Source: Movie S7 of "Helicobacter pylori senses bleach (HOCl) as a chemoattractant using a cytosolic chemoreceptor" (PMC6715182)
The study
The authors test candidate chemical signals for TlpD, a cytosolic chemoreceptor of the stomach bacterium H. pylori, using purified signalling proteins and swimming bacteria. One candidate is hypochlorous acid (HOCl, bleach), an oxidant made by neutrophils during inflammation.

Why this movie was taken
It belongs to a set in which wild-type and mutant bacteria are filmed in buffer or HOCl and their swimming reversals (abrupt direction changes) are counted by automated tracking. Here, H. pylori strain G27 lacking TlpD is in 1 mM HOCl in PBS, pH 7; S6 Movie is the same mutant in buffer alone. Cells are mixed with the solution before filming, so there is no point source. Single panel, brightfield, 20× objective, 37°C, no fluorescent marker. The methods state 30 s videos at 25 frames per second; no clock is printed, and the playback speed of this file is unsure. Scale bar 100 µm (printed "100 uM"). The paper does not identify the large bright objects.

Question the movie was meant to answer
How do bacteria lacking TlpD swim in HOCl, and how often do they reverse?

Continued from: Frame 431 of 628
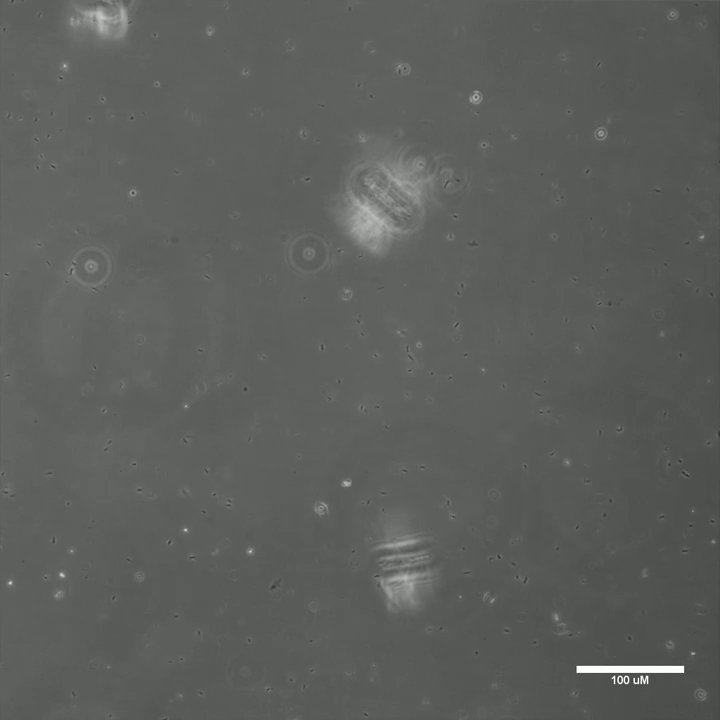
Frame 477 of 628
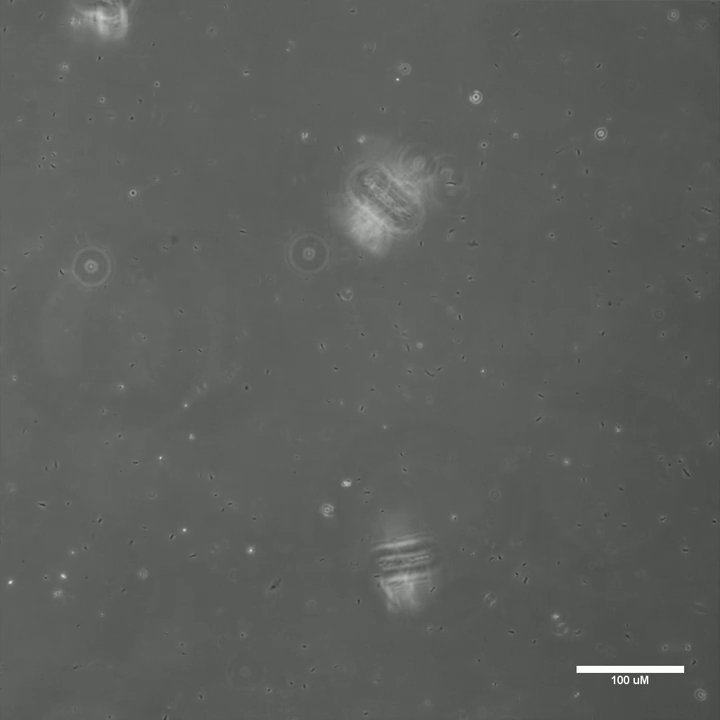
The ΔTlpD population keeps swimming in HOCl for nearly two more seconds (at 25 frames per second): many free rods change places between the large objects without a common heading.

The ringed body above the lower large object gives a contrast. It starts almost still, then creeps steadily about 6 µm, while the bright body beside it stays fixed. That is roughly a tenth of the speed of the swimmer followed earlier. It is probably an out-of-focus, unattached cell or small clump that is weakly propelled or nudged by its neighbours. A weak local current is possible, because the attached body would not reveal one.

Farther left, a faint body appears late, brightens and holds its place for about 0.6 s, perhaps a swimmer that tipped end-on and stuck briefly. The row of rods between the large objects breaks up around one rod that stays put, again passing encounters rather than HOCl-driven clumping. I can assign no reversal, so HOCl's effect on CheA–CheY signalling remains open.

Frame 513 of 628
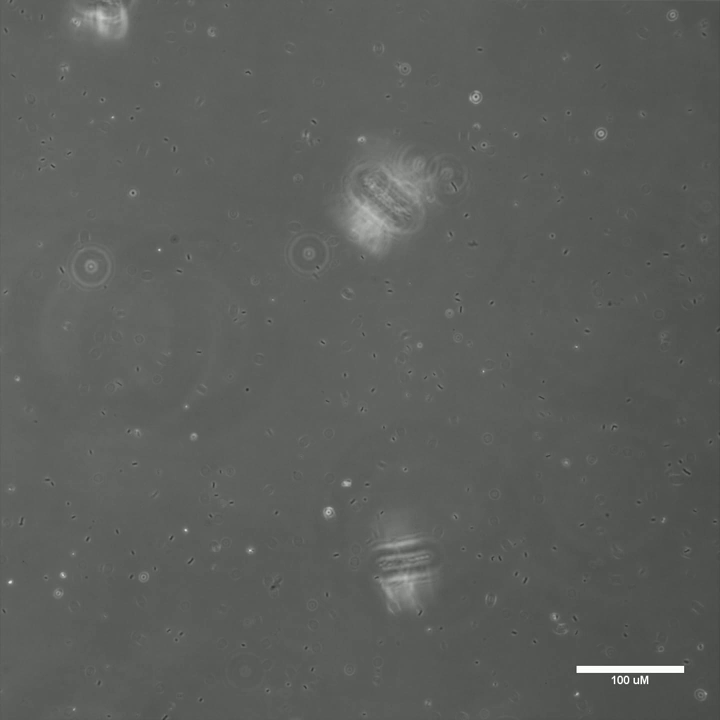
One ΔTlpD cell now makes a probable reversal. Near the field's left edge a rod swims roughly 20 µm one way, stops at the end of a straight path, then moves back in nearly the opposite direction for over half a second, as expected if its motors switched rotation; a second rod passes close by, so a deflection is not excluded. It stands out because most followed cells keep running: for about 1.4 s (at 25 frames per second) free rods travel in differing directions, several along smooth loops. A loose string of rods left of the fixed bright body largely holds its position, so swimmers and held cells still share the field.

The bright point that had held its place for about 0.6 s dims to a faint outline within a quarter of a second and is then gone. A point higher up flares and vanishes by half a second. Both fit cells tipping or leaving focus. By contrast, a bright body below a steady point fades and returns repeatedly at one site, probably an attached cell or group rocking.

The creeping ringed body now moves only about 2–3 µm and sharpens, so drift or nudging looks likelier than sustained swimming. The many rings at the end match the 128-frame detail refresh, not new arrivals.

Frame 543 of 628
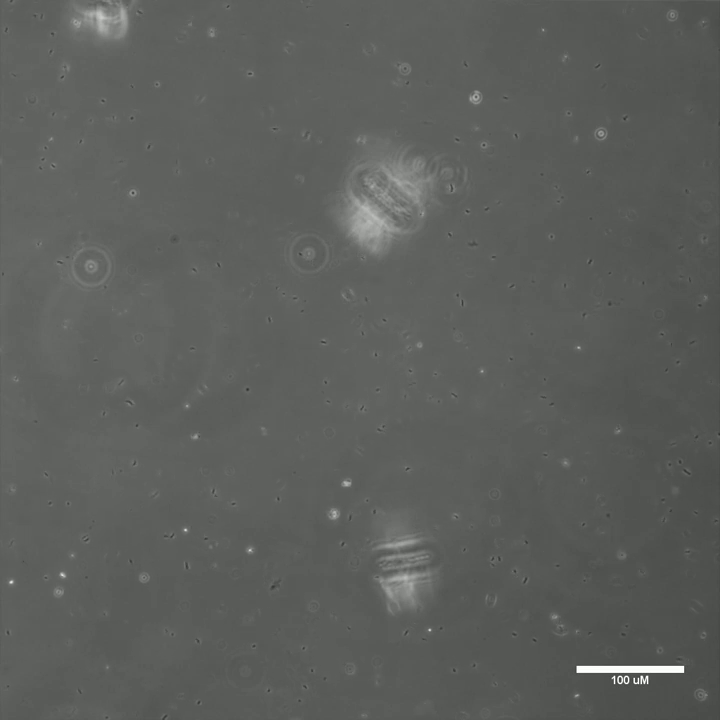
The ΔTlpD cells keep their flagellar drive in HOCl over another 1.2 s (at 25 frames per second), and this time a long, curved body travels as a unit. Left of the flickering attached body, it moves about 25–30 µm toward the upper large object, passing a stationary rod on the way. It changes repeatedly between a curved dark form, a straight rod and a bright body, as a bent body would if it rolled while swimming. At about 20–25 µm/s it rivals the single swimmer followed earlier. It is probably a pair of undivided daughters or joined cells, or one unusually long cell. It shows no turn-back, and joined cells would be poor reporters of CheY-P control anyway.

The ringed body creeps on about 5 µm, mostly in the first 0.6 s, so my view that it was fading into mere drift was premature; weak propulsion remains possible. Its bright neighbour stays fixed. The loss of faint outlines since the refresh is probably lost video detail. I can assign no reversal confidently.

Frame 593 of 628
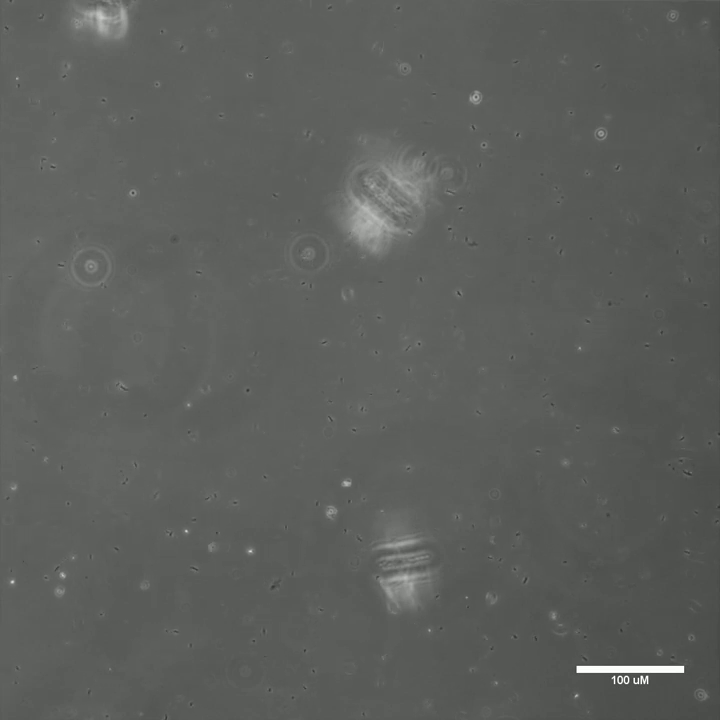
The long, curved ΔTlpD body swims on for about one more second in HOCl (at 25 frames per second), then meets a held rod beside the flickering body and stalls there for about a second, still turning against it. Its motors evidently keep working while contact stops its progress. Whether it sticks, or switches flagellar rotation, cannot be told during the contact.

Other cells swim throughout but not all at one speed. Left of the bright bodies above the lower large object, two rods, if I have linked them correctly, head the same general way for the last second. One covers about 20 µm along its own long axis, while the other manages roughly half that. The slower cell may be swimming partly out of the focal plane, dragging near the glass, or carrying weaker flagella; one pair cannot show oxidant damage. At least four more cells complete most or more than a circle.

Held cells persist beside them: several single rods and a close pair keep their places throughout. A steady bright point nearby dims in place, probably by tilting. The ringed body stops advancing, shifts back about 3 µm and becomes irregular, suggesting a turning clump rather than a swimmer.

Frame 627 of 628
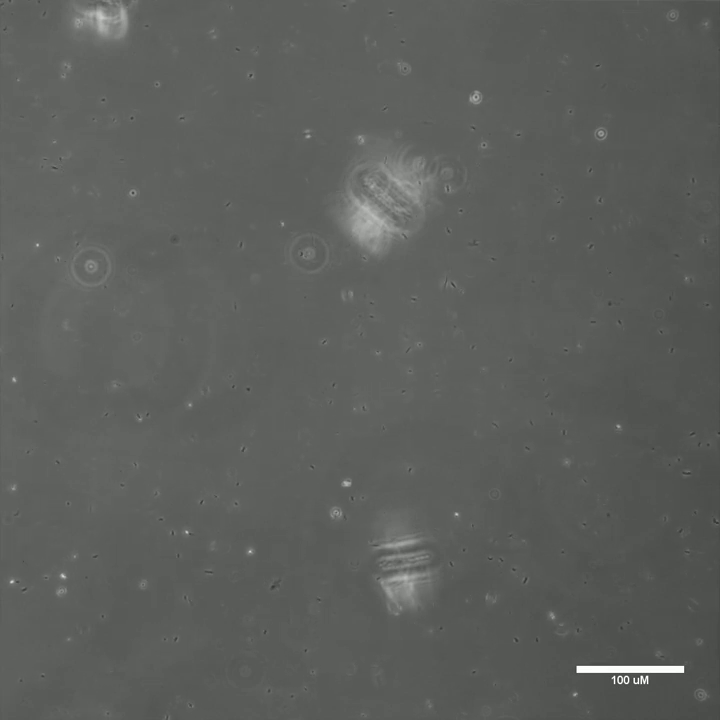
The ΔTlpD cells are still swimming at the end of the recording, at the same 20 µm/s or more as at the start, so 1 mM HOCl has not visibly cost the population its flagellar drive over about 25 s (at 25 frames per second).

The long, curved body leaves the held rod where it had stalled and swims about 28 µm in 1.3 s, again rolling between dark and bright forms. It leaves nearly opposite to the way it arrived. A switch in flagellar rotation would do this, but so would swinging round while caught on its neighbour, so this is not a clean reversal. Elsewhere a lone rod covers roughly 10 µm in the last half second without turning back. Several bright points and single rods stay fixed. The ringed body creeps another 4–5 µm beside its stationary neighbour, so slow drift or weak propulsion both remain possible.

The movie shows sustained, mostly smooth swimming without TlpD, with at most a few turn-backs among many followed cells. Whether HOCl leaves CheA–CheY signalling unchanged depends on tracked counts compared with buffer and wild type.

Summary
*H. pylori* swims by flagella driven by the proton motive force; chemoreceptors set CheA activity, and CheY-P shifts flagellar rotation, seen as reversals. Without TlpD, these cells should still have TlpA, TlpB and TlpC. In 1 mM HOCl they swam from start to end, about 25 s (25 frames per second assumed; if the file spans the stated 30 s, speeds fall by about a sixth). Swimmers moved at a median of about 28 µm/s (middle half 18–35), without slowing over time and with no common heading. Paths were smooth arcs and loops. One rod could be followed for about 20 s and 500 µm, another for 12 s of repeated loops, without turning back. Gatherings of rods usually dispersed, with no spreading clumping or obvious lysis.

About half of the in-focus rods did not travel over a second. One spun in place at about 2.5 turns per second, then left and swam off. Several bodies called fixed or attached creep 3–12 µm, one about 20 µm, mostly in one direction, so they are probably unattached in a weak drift; the dark clump and a few bodies do stay put.

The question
The movie answers this largely. Cells lacking TlpD keep swimming in HOCl, and they rarely reverse. A search for abrupt turn-backs in about 1,380 s of followed swimming gave five candidates; only one, near frame 479 (frames 477–513), looks like a probable reversal. The same search gave three candidates in about 560 s for this mutant in buffer (S6), so no difference is visible, but 53 in about 800 s for wild type in buffer (S1), several of them plain retraced paths. The search caught roughly half of turn-backs made artificially by playing the movie backwards, and it cannot see runs shorter than about 0.4 s, so these are minimum rates, not replacements for the paper's counts. S1 is also more crowded and its cells slower.

The result fits HOCl having no effect without TlpD. A caution is that the mutant hardly reverses even in buffer, so a further drop would be hard to detect. Wild type in HOCl was not counted here.

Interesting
1. Of 68 cells that completed a circle, 58 turned the same way; in buffer, 21 of 21 did. In other work the sense of near-surface circles reports the direction of flagellar rotation (PMC7834020), and wild type here curved both ways about equally. These mutants may therefore stay mostly in one rotation mode. I am moderately sure; cells at the opposite glass would also turn the other way. Filming at a known surface with labelled flagella would test it.

2. Swimmers and non-travelling cells share the field. This could reflect oxidant damage, culture age or handling. The spinning cell that left (frames 327–373) shows that some held cells have working motors. Tracking fractions over time in buffer and several HOCl doses, with a membrane-potential dye, would separate the causes.

3. A long, curved body swims at 20–25 µm/s, stalls about a second against a held rod, then leaves nearly backwards (frames 513–627). It may be undivided daughters with two flagellar bundles, and the turn may be a reversal or a collision. Trackers should perhaps exclude such cases. Membrane and flagellar-sheath labelling with high-speed imaging would show which.

